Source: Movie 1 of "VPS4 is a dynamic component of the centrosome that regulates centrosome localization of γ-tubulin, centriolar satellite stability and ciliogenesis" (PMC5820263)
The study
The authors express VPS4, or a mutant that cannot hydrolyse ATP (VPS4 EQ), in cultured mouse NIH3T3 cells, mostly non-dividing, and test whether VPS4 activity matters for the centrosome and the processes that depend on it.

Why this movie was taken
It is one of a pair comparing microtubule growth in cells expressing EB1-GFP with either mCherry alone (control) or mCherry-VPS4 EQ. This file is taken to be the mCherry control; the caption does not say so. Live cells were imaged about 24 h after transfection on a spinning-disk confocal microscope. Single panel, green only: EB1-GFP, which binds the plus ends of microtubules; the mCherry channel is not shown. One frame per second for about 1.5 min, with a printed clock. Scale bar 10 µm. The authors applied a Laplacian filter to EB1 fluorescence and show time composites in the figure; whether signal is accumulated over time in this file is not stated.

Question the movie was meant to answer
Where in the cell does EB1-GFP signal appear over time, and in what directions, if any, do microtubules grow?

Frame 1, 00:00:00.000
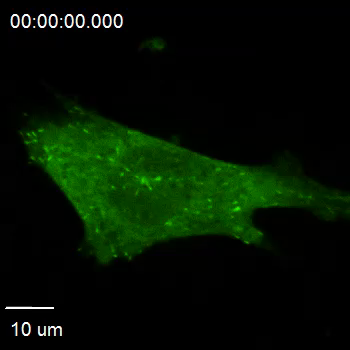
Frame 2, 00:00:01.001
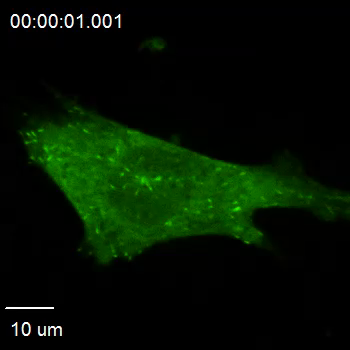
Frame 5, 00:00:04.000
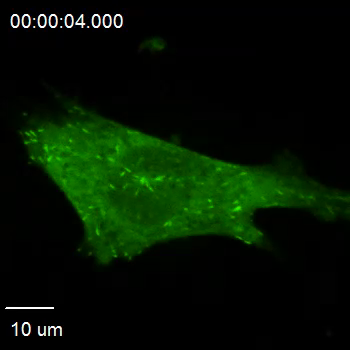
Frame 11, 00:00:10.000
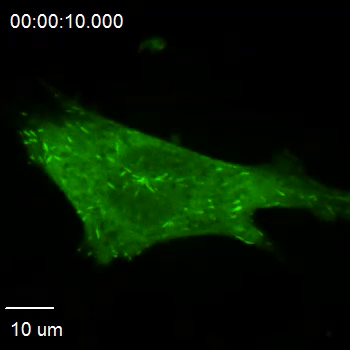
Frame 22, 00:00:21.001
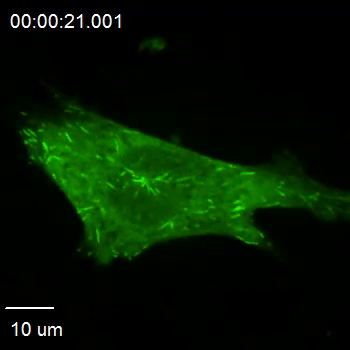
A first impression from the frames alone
A belt between the aster and the cell edge stays poor in EB1 paths for 90 s while the edge fills densely. Seen: the aster and the marginal zone both gain many paths. The cytoplasm between them keeps only a few short, isolated streaks, although the file retains earlier signal. Inference: if most peripheral plus ends had travelled out from the centrosome during the movie, their paths should have crossed this belt. At 0.1 µm per second, an end leaving the aster at the start would cover about 9 µm. The sparse belt suggests that many peripheral ends belong to older microtubules that shrink and are rescued near the edge, or to microtubules nucleated locally. This separates 'outward-pointing' from 'recently emitted by the centrosome', which matters for an assay meant to report centrosome function. The main alternatives are that ends cross the belt above or below the optical section, or that their comets there are too dim to exceed the retained diffuse signal.

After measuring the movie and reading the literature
Growing microtubule tips concentrate at the fibroblast edge
In one imaged mouse fibroblast the zone between the central microtubule star and the cell edge shows about a third as much microtubule-growth trace as the edge; the cause was not testable here, but the pattern matches one already published for the same cell line.

What the movie cannot settle comes first. Deciding where the edge microtubules come from needs volume imaging, a tubulin or minus-end label, and centrosome ablation. The one available proxy, counting tracks that cross successive shells, failed because the running maximum breaks tracks up.

A growing microtubule carries EB1 at its plus end, so accumulated EB1 paths show where microtubules are growing. In this one NIH3T3 fibroblast a small star marks the presumed centrosome, the edge of the broad lobe fills with paths, and the cytoplasm between stays sparse. The file keeps nearly every pixel's past maximum.

The belt is present in the pixels. From 20% to 60% of the way to the edge, 5-8% of the area carries bright trail, against 16-22% further out. The outer zone is richer in 10 of 10 sectors, and the deficit survives removal of nuclear pixels. Synthetic comets are recovered in the belt no worse than at the edge, so retained background is not the cause.

Three results narrow it. The only unaccumulated picture, frame 1, leans the same way but is not significant (12 vs 40 spots, p=0.14). The other movie, presumed VPS4 EQ, is not significant either (p=0.09). The nearly empty gap is only 6-8 µm from the aster; from 8 to 14 µm total trail per shell is about that of the aster, so much of the contrast with the aster is paths spreading over a larger area. The informative part is the rise to about twice the aster's amount at 14-22 µm.

Comets move at a median 0.092 µm/s (52 tracks), and the tracker recovers injected speeds correctly. In 89 s that is 8 µm, or 14.5 µm at the 95th percentile, while the lobe edge lies about 17-28 µm away. Typical edge comets therefore did not leave the aster during filming, whatever the belt looks like. The first reader's use of the belt to show this was unnecessary.

Rescue near the edge or non-centrosomal growth would explain the excess, but this is inference. Passage of ends above or below the focal plane remains possible in the thick, nucleus-containing region.

The source paper scores only presence of radial growth; Fig. 5a shows this cell without comment on the belt, and the supplement has no EB1 experiment. The same distribution was already counted in NIH-3T3 cells: density rises to the edge, and almost no microtubule grows directly from centrosome to edge (PMC6698575). Observation confirmed in one cell, mechanism untested, result already known.

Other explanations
1) Ends cross the belt above or below the optical section (about 40% that it explains a large part; overlaps with the main explanation). For: the belt overlaps nucleus and thick cytoplasm; diffuse signal plateaus inside about 3-4 µm from the edge, as expected once the cell is thicker than the section; belt trails look slightly wider (median FWHM 0.81 µm, n=8, at 0.4-0.6, vs 0.64-0.66). Against: trails are already dense at 0.6-0.8 of the radius where background is as high. Not excluded.
2) Retained background hides comets in the belt (about 10%). Against: injection recovery no worse there; background rises 19-22 levels in the belt and 25-29 outside it. Comets truly dimmer in the belt would still be lost.
3) Geometry only, a fixed number of outward ends spreading with radius (about 10% as sole cause). Explains much of the aster-to-belt fall, not the rise towards the edge. Frame-1 counts in equal radial widths (4, 4, 8, 15, 25) also rise, but are few.
4) Slower growth at the edge leaving more signal (about 5%). Median 0.078-0.096 µm/s far out vs 0.094-0.115 further in, too small a change.

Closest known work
PMC6698575 (opened), Zvorykina et al. 2018, NIH-3T3 with EB3-RFP, 100 s movies and maximum projections. Same: growing-end density rises from interior to edge, densest at the active edge (0.34 per µm2, twice the stable edge); centrosome makes short ephemeral microtubules; almost none go directly from centrosome to edge; edge rescue and non-centrosomal growth proposed. Z-stacks around the centrosome showed few comets above or below. Differs: EB3-RFP, faster growth (about 21 µm/min vs about 5.5 here), many cells, no VPS4. Its density rises linearly from the interior; the narrow 6-8 µm gap here is from one cell. Nothing substantive is left as new.
PMC1971230 (opened): myoblast ends dwell near the cortex about 5 min; not a radial density.
PMC5962052 (opened): simulation confining ends near the boundary.
PMC6035287 (opened): cites CLASP-stimulated rescue at cell edges.
PMC5207775 (opened): centrosome-only asters predict density falling outward; frog egg system.
PMC4074188 (opened): Cep192 loss shifts growth to non-centrosomal sites.

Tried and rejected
Masking by retained background (injection); nucleus alone; radial spreading alone; mis-measured speed (tracker calibration). Uninformative: shell-crossing counts. Did not reach significance: frame 1 alone and Movie 2 sectors. Three papers guessed by id were not in the open collection.

